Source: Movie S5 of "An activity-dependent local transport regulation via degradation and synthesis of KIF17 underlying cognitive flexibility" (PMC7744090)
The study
The authors use cultured mouse hippocampal neurons and mice to test how neuronal activity affects the amount and transport of KIF17, a kinesin motor found in dendrites, and what role the 3'UTR of its mRNA plays.

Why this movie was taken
It is a drug test of a translation reporter. Dendrites express Kaede joined to the KIF17 3'UTR, without KIF17 coding sequence. Existing Kaede was photoconverted from green to red with a 405-nm laser, so green signal (apparently the channel shown here, in white) reports Kaede made afterwards. All neurons received NMDA (50 µM, 5 min). Four panels, top to bottom, by pretreatment: anisomycin (blocks protein synthesis), actinomycin D (blocks transcription), lactacystin (blocks the proteasome), calpeptin (blocks calpain). Coloured circles are measured areas; red lines, where present, are drawn dendrite outlines. Confocal, about 62 min, starting 1-3 min after stimulation ended; frame interval for this movie not stated (1.5-3.5 min for such recordings). Scale bar 20 µm (from the matching figure).

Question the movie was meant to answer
Does reporter signal in dendrites change after NMDA, where, and does this differ between the four drugs?

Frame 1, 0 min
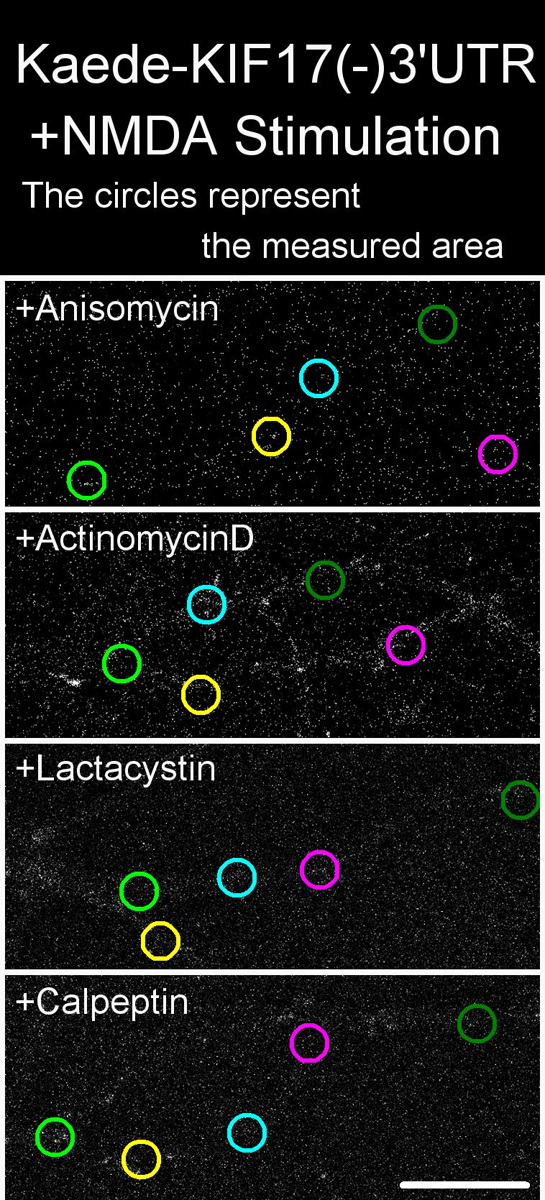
Dendrites of hippocampal neurons hold ribosomes and selected mRNAs far from the soma, so they can make protein near active synapses. A transcript's 3'UTR often decides whether it is carried there and when it is translated. Here the KIF17 3'UTR is attached to Kaede alone, so the reporter carries the motor's mRNA control without its transport activity or its coding-sequence degradation signals. NMDA receptors have just admitted calcium, which in neurons can alter translation and also activate calpain and proteasomal breakdown. The drugs separate these routes: anisomycin tests for new synthesis, actinomycin D for new transcription, and lactacystin and calpeptin for two kinds of proteolysis.

At this point the dendrites contain little unconverted Kaede, as expected soon after photoconversion. With anisomycin, only scattered speckle, mostly detector noise, is visible, and no dendrite stands out. The actinomycin D dendrites are already faintly traced by aligned grains and a few brighter spots, either residual unconverted Kaede or early synthesis; one frame cannot tell which. Lactacystin and calpeptin neurons show only weak, patchy haze. Because these starting levels differ, each dendrite's change over time will say more than brightness compared between drugs. New Kaede must also fold and mature before it fluoresces, so its signal will lag translation.

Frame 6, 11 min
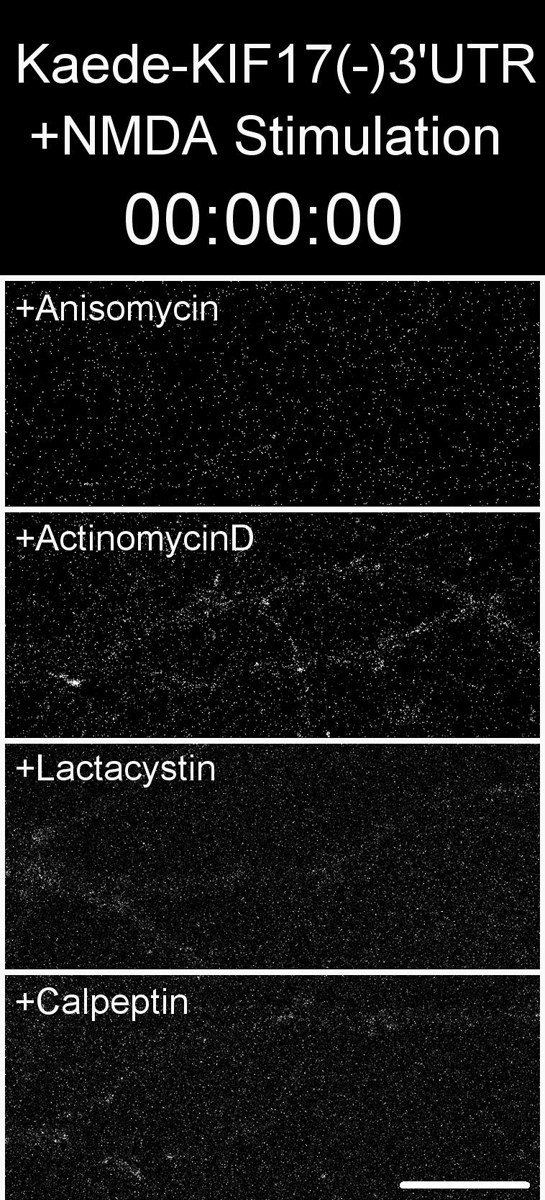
The neurons have not yet had time to respond: the movie's clock reads zero here, so this is the baseline, 1-3 min after NMDA ended, and not 11 min of reporter synthesis. The earlier view was probably a still marking the measured areas rather than a separate, earlier time point.

Without the circles, the starting state is easier to read. Actinomycin D dendrites form a faint branching network with a few brighter spots, lactacystin dendrites appear as a dim fork, and calpeptin dendrites as short, broken stretches. Anisomycin dendrites remain almost indistinguishable from noise.

Kaede could be translated within minutes, but its chromophore generally matures more slowly. This signal is therefore more likely unconverted Kaede, or protein made before NMDA and still maturing, than a response to NMDA. The clearer outlines of the actinomycin D dendrites cannot be read as a drug effect; later gains must be judged against this baseline.

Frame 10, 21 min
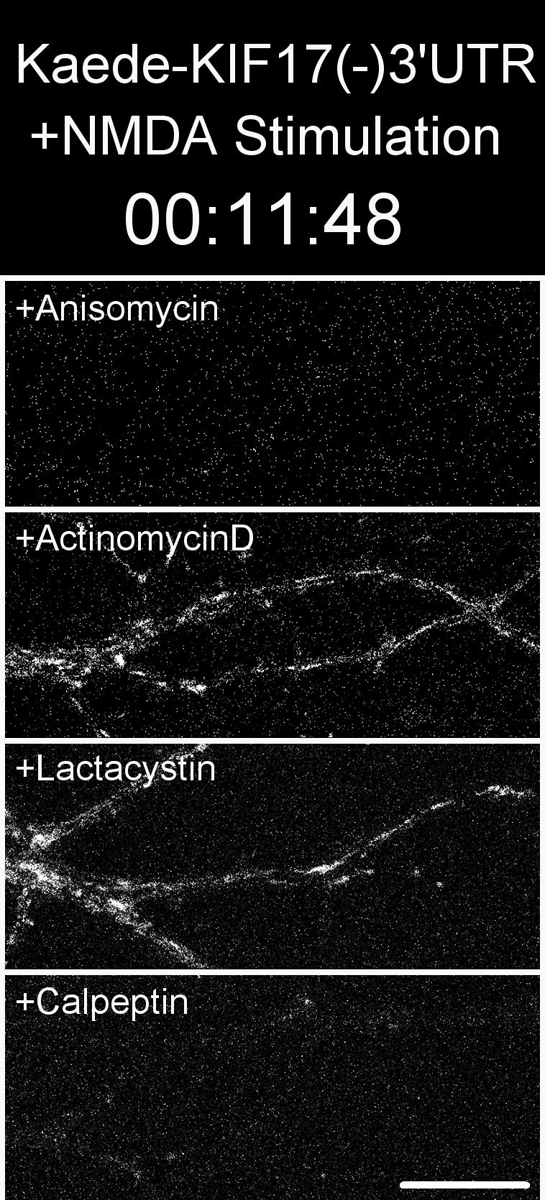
Dendrites treated with actinomycin D or lactacystin are gaining unconverted Kaede, while anisomycin dendrites stay near noise level. The actinomycin D dendrites brighten stepwise over about 9 min; their branches then level off, while the trunk still creeps upward. Since transcription is blocked, this fits translation from KIF17-3'UTR mRNA already present. Their mid and outer stretches brighten before the thick trunk, which argues against a simple wave of Kaede diffusing from an unconverted soma. So fast a rise probably includes Kaede made earlier and still maturing.

Lactacystin dendrites first gain gradually, rising two- to threefold above background by 8:51 on the clock, then roughly double along all branches within the last 3 min. Synthesis or slowed degradation fits the gradual part better than the jump: hazy dendrites sharpen and scattered puncta outside them appear at the same moment, so a focus change probably contributes.

Calpeptin dendrites show no lasting gain. The reporter lacks KIF17 coding sequence, so calpain may instead help relieve translational repression. In other neurons it degrades the repressor PAIP2, and a companion recording of this reporter stays dim after PAIP2A knockdown; after NMDA, calpain 1 also cleaves the repressor G3BP1 (PMC13219515). With one field per drug, the link here remains a guess.

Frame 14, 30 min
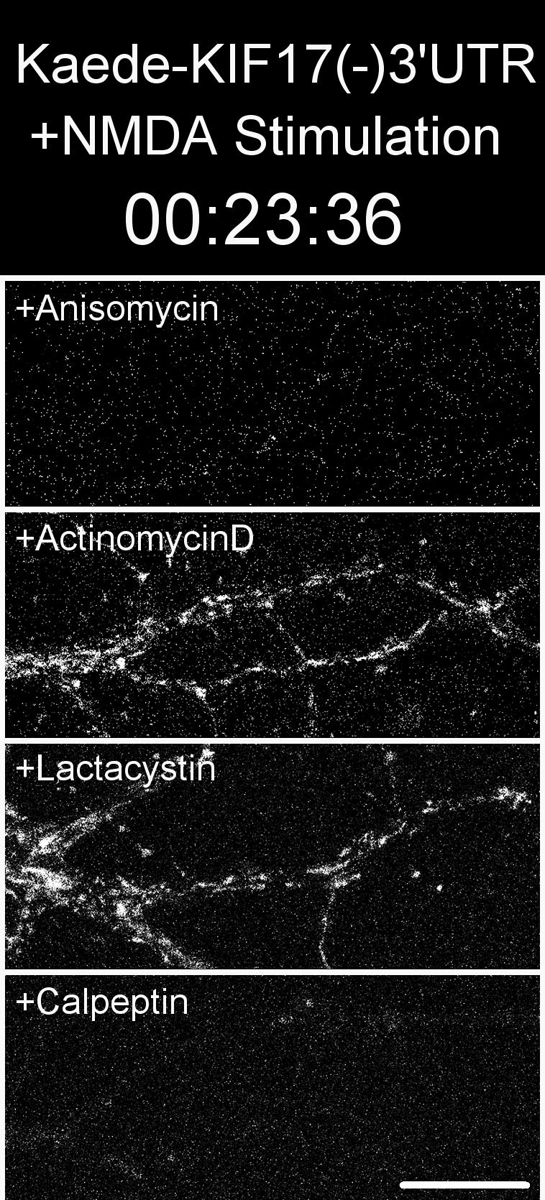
Dendrites treated with actinomycin D go on accumulating unconverted Kaede mainly in the trunk, which gains about 40% more above background between 11:48 and 23:36 on the clock, while their branches mostly hold. Lactacystin shafts gain little after the first 3 min of this interval. The lactacystin gain has now lasted about 12 min, so it was not a momentary focus flicker, though a lasting focus shift remains possible. Their signal also becomes clumpier and separates into thin strands running side by side within one dendrite. A swelling would fill the dendrite's whole width, so Kaede is more likely gathering inside the shaft. Coral proteins of this family are prone to form granules in cells (PMC6195611).

A thin side process emerges midway along the lactacystin dendrite and lights up over most of its length within about 6 min, too fast for growth; an existing process probably filled with Kaede or came into focus. The fine process bridging the two actinomycin D dendrites, already visible early on, also becomes clearer.

Anisomycin dendrites are no longer quite indistinguishable from noise: two spots on a faint line persist over the last two frames, consistent with leftover maturation, incomplete block or focus drift. Calpeptin dendrites fade slightly if anything, so they still show no sign of accumulating reporter.

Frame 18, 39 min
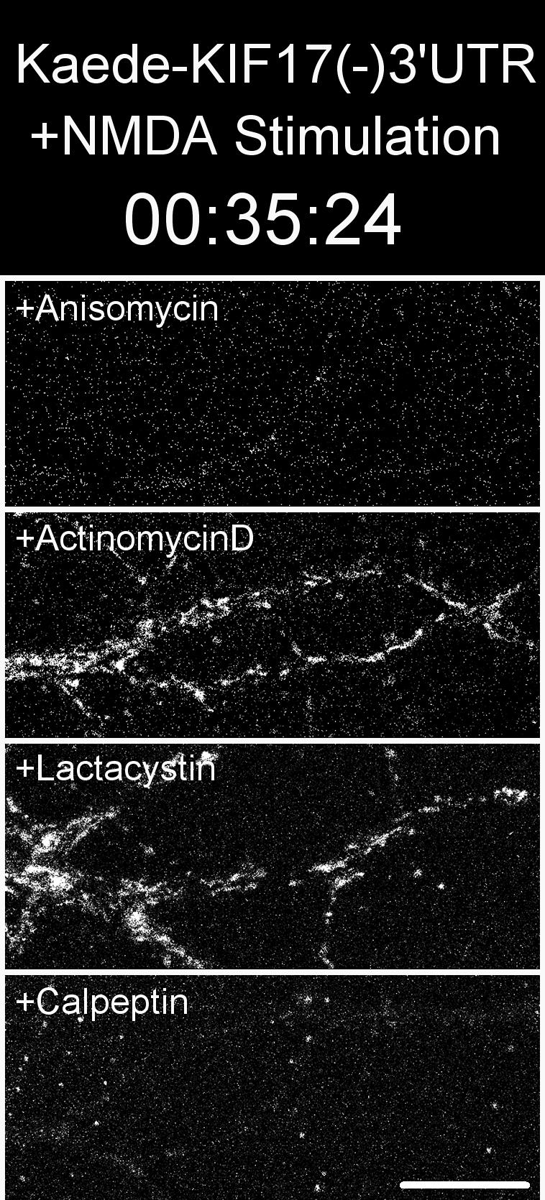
Dendrites treated with actinomycin D or lactacystin have stopped visibly accumulating Kaede and now mainly retain it in their thicker parts. The actinomycin D trunk reaches its plateau by 26:33 on the clock, and the fine process bridging the two main dendrites becomes fainter while those dendrites stay bright. In the lactacystin field, the point where the side process leaves stays bright and clumpy, but the dendrite on its soma side breaks into gaps, and the side process becomes dimmer and beaded. The remaining signal still runs as separate strands and clumps inside the shaft, as expected if newly made Kaede collects into aggregates or organelles. NMDA-induced dendritic beading would instead widen the shaft and is less likely. Slow focus drift could drop the thinnest processes first, and their earlier sudden appearance makes it a strong candidate for their fading.

Calpeptin dendrites still do not brighten. New, mostly stationary puncta appear from about 29 min on the clock, but they are scattered rather than aligned with dendrites, so they are probably debris or another focal plane, not local synthesis.

Anisomycin dendrites keep two fixed spots and a barely traceable line. That line has roughly doubled its very small excess over nearby noise, but the gain is tiny beside the tenfold rise of the actinomycin D trunk, as expected if synthesis is largely blocked.

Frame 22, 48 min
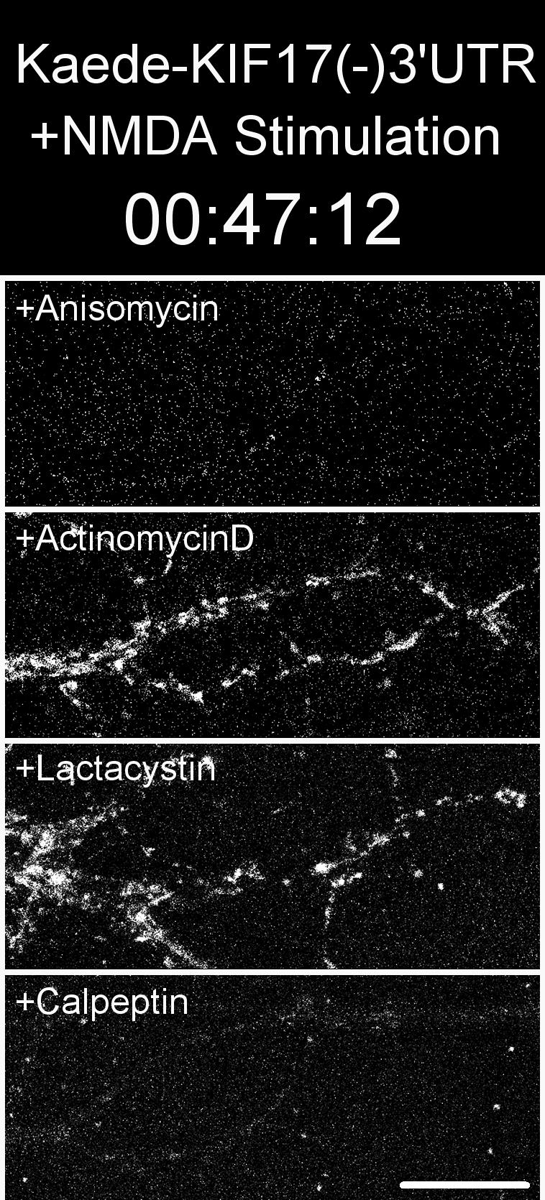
Dendrites treated with actinomycin D or lactacystin hold their Kaede without a clear further gain, but it becomes more unevenly distributed. The lower actinomycin D dendrite breaks into short bright stretches, and its bridging process is almost lost by the end of the interval. In the lactacystin field, the dendrite's Kaede gathers into compact clumps near the side branch and at its far end. Soluble Kaede should diffuse away from a translation site within seconds to minutes, so clumps that stay put this long are probably not freely soluble protein. In companion recordings, this reporter forms similar immobile puncta in NMDA-treated dendrites, well inside the smooth edges traced from transmitted light, and those in isolated dendrites do not spread into a bleached stretch. Aggregates or organelles therefore explain the clumps better than dendritic beading, and focus drift alone would not concentrate them. An aggregate also need not mark where the protein was made.

In the calpeptin field, several puncta vanish while a faint, continuous line emerges along the far upper dendrite. This probably reflects a changing focal plane, so the apparent slight fading before it is weak evidence of Kaede loss. Even so, these dendrites show no rise like that in the other two fields.

Anisomycin dendrites keep the two fixed spots and a line that flickers near noise, consistent with largely blocked synthesis.

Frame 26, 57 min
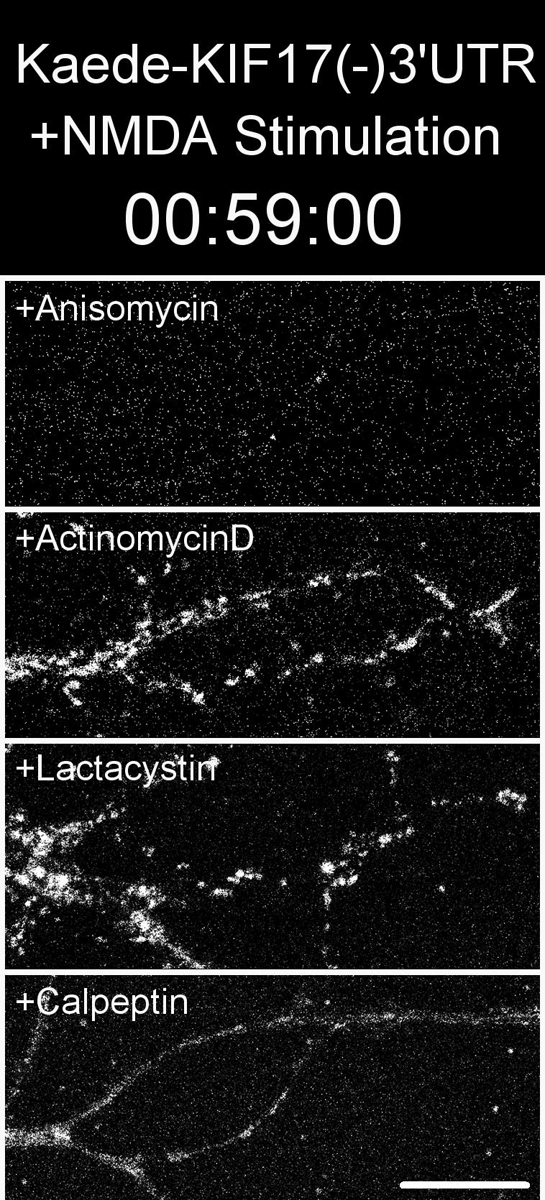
Calpeptin-treated dendrites do contain unconverted Kaede. Between 53 and 56 min on the clock, the trunk, its fork and both long branches appear together, with the trunk about sixfold brighter above background, then hold steady. Translation with chromophore maturation, or diffusion from the soma, could hardly fill a whole arbor so evenly in 3 min, so these dendrites most likely returned to focus. A companion control field shows the same kind of step, with broad hazy dendrites turning thin and sharp within about a minute. The flat course under calpeptin is therefore an uncertain measure of synthesis, and the calpain-derepression idea gains little support from it. The dendrites now look clearer than at baseline, but better focus alone could explain that.

These dendrites are also fairly smooth. Actinomycin D and lactacystin dendrites, by contrast, gather Kaede into rounder clumps separated by wider, dimmer gaps, without an obvious overall gain. If the clumps are aggregates, as seems most likely, a smoother dendrite may simply hold too little newly made Kaede to aggregate, or have been poorly focused while clumps formed elsewhere; one field cannot show that calpeptin itself prevents clumping.

Anisomycin dendrites trace a faint line that comes and goes, with no sustained accumulation.

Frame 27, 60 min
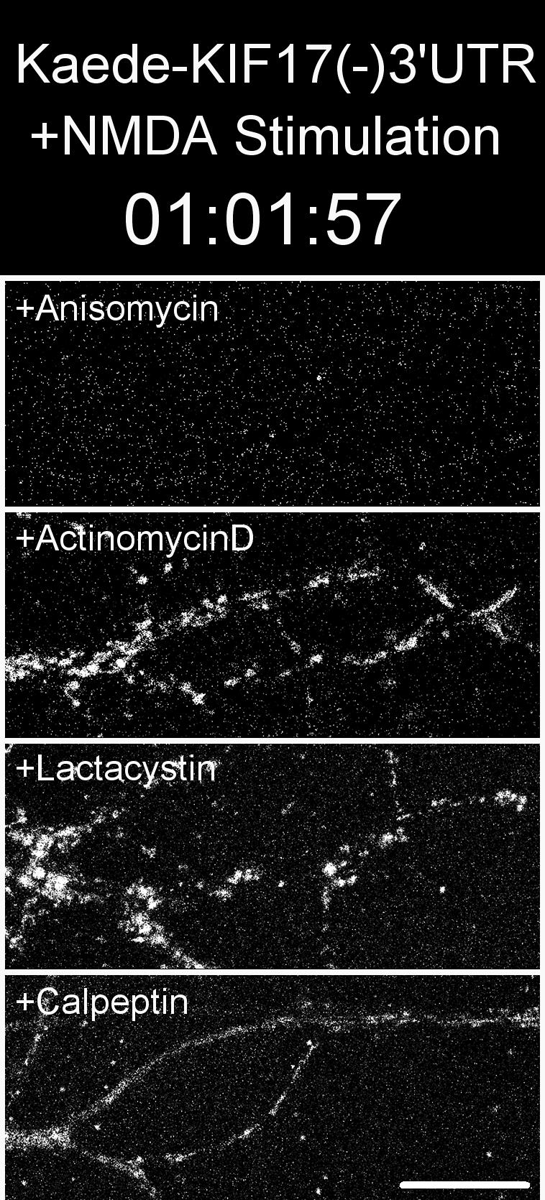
Dendrites in all four fields hold roughly the Kaede they had 3 min earlier, so the system ends on a plateau. In the actinomycin D field, the fine process bridging the two dendrites is faintly visible again, so its earlier fading was probably focus drift, not Kaede loss. In the lactacystin field, one thin process becomes more continuous while the side process below stays broken, again pointing to focus. The clumps on the main shafts stay in place, as aggregates or organelle-bound Kaede would. Calpeptin dendrites remain mostly smooth, but scattered puncta become clearer as the far upper branch becomes patchier, so their late brightness still cannot be separated from focal plane.

The firmest contrast is that Kaede rises early with transcription blocked but hardly at all with translation blocked. That supports synthesis from existing KIF17-3'UTR mRNA, probably partly within dendrites. No unstimulated neurons are shown here, but in a companion recording the same reporter brightens steadily after NMDA and stays flat without it, so NMDA is probably the trigger. The anisomycin field's dim start leaves unequal reporter expression possible.

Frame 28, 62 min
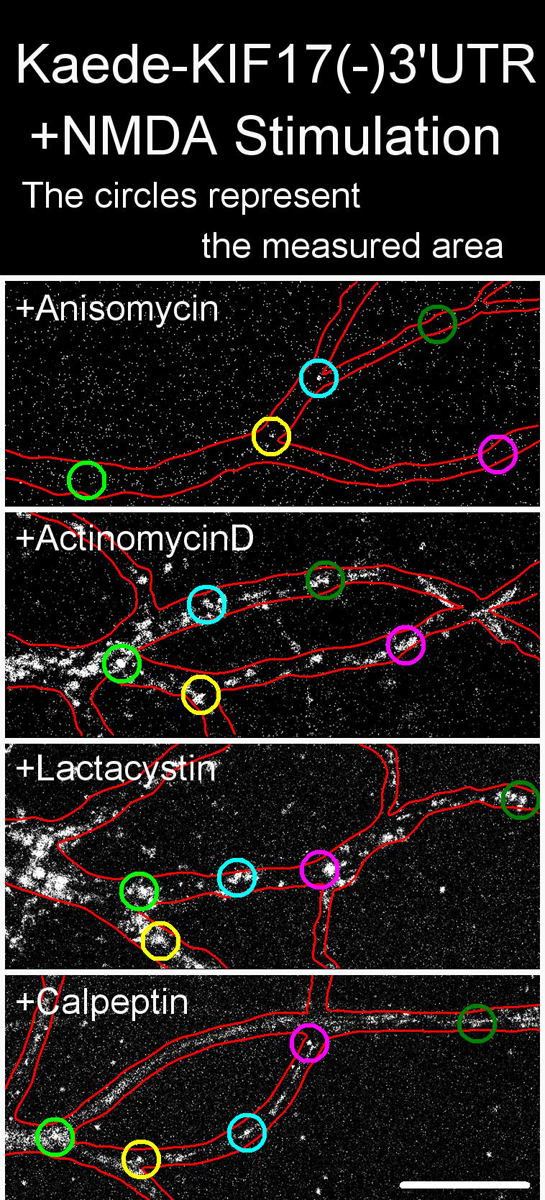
The neurons have not moved on: this is the last time point again, now with dendrites outlined and measured areas marked. What it adds is anatomy. The anisomycin field contains a branching dendrite of ordinary calibre, and its two lasting spots sit at or near branch points. Its darkness is therefore not an absence of dendrite. It fits blocked synthesis, though low reporter expression remains possible.

Under actinomycin D and lactacystin, Kaede clumps lie within outlines that run fairly smoothly past them and across the dim gaps. The outlined branches are about 3.5-4 µm wide, but a typical clump is only about 1 µm across and often sits to one side. Swellings would bulge the outline and fill it, so Kaede is more likely concentrated inside a shaft of normal shape, in aggregates or organelles that may lie near where it was made. Hand-drawn edges could miss small beads.

Several measured areas sit on bright clumps, while calpeptin's include both trunk and puncta, so they sample local hotspots rather than whole dendrites. The early rise despite blocked transcription still best supports translation of existing mRNA.

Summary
Dendrites can translate localized mRNAs near synapses, and the 3'UTR helps decide where and when. Here the KIF17 3'UTR controls Kaede alone, so new unconverted Kaede reports the mRNA's regulation without the motor's transport. Times are from the movie clock. At 0 min, 1-3 min after NMDA, all four fields were dim, with actinomycin D dendrites already faintly traced. Their branches brightened over about 9 min and their trunk until about 26 min. Lactacystin dendrites rose two- to threefold by 8:51, then jumped by 11:48, probably helped by focus. Because transcription was blocked in the first case, existing mRNA probably supplied the new protein, though Kaede made earlier and still maturing may have contributed. Both then held a plateau while their initially more continuous signal gathered into clumps, visible from about 20 min and strongest at the end. Calpeptin dendrites stayed barely visible until 53-56 min, when the whole arbor appeared at once, most likely by returning to focus. Anisomycin dendrites showed only two small persistent spots and a faint line that rose slightly and fell back, as expected if synthesis was largely blocked.

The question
Partly. Reporter signal rises along shafts and branches with actinomycin D or lactacystin (0 versus 11:48) and persists to the end; the marked areas end about four times brighter on the display. With anisomycin it stays near noise, although the final outlines confirm a dendrite there. This supports a need for translation but not new transcription or proteasome activity. Calpeptin areas are flat from 0 to 53:06, which fits the authors' legend that calpeptin attenuated synthesis, but they end about 2.6 times brighter (01:01:57). Probable refocusing makes both the flat course and the late gain uncertain, so this field alone does not settle a need for calpain. A companion movie shows the reporter rising with NMDA and flat without it, which supports NMDA dependence. One field per drug, unequal baselines and no drug-free neurons here prevent ranking the drugs. The measured circles favour some local hotspots.

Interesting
1. Kaede changes from more continuous to clumped under actinomycin D and lactacystin, while calpeptin dendrites remain smoother. The clumps are about 1 µm across inside outlines 3.5-4 µm wide, and in companion movies similar puncta sit within smooth dendrites and do not refill a bleached stretch. Aggregates or organelles are therefore more likely than dendritic beading. The calpeptin difference is uncertain. A volume-filling dye and a lysosome marker, in z-stacks with and without NMDA, would test this.

2. Mid and outer actinomycin D dendrites brighten before the thick trunk, suggesting local translation rather than supply from the soma. A companion movie of isolated dendrites, which also gain reporter after NMDA, agrees. Confidence here is moderate, because focus and maturing Kaede could contribute. Isolated dendrites with actinomycin D or anisomycin, or puromycin-proximity labelling of new Kaede, would test it.

3. Two spots persist at or near branch points under anisomycin. They could be leftover mature Kaede, incomplete block or autofluorescent organelles. Confidence in any one is low. Untransfected dendrites, a lysosome marker and a puromycin assay of the block would help distinguish them.

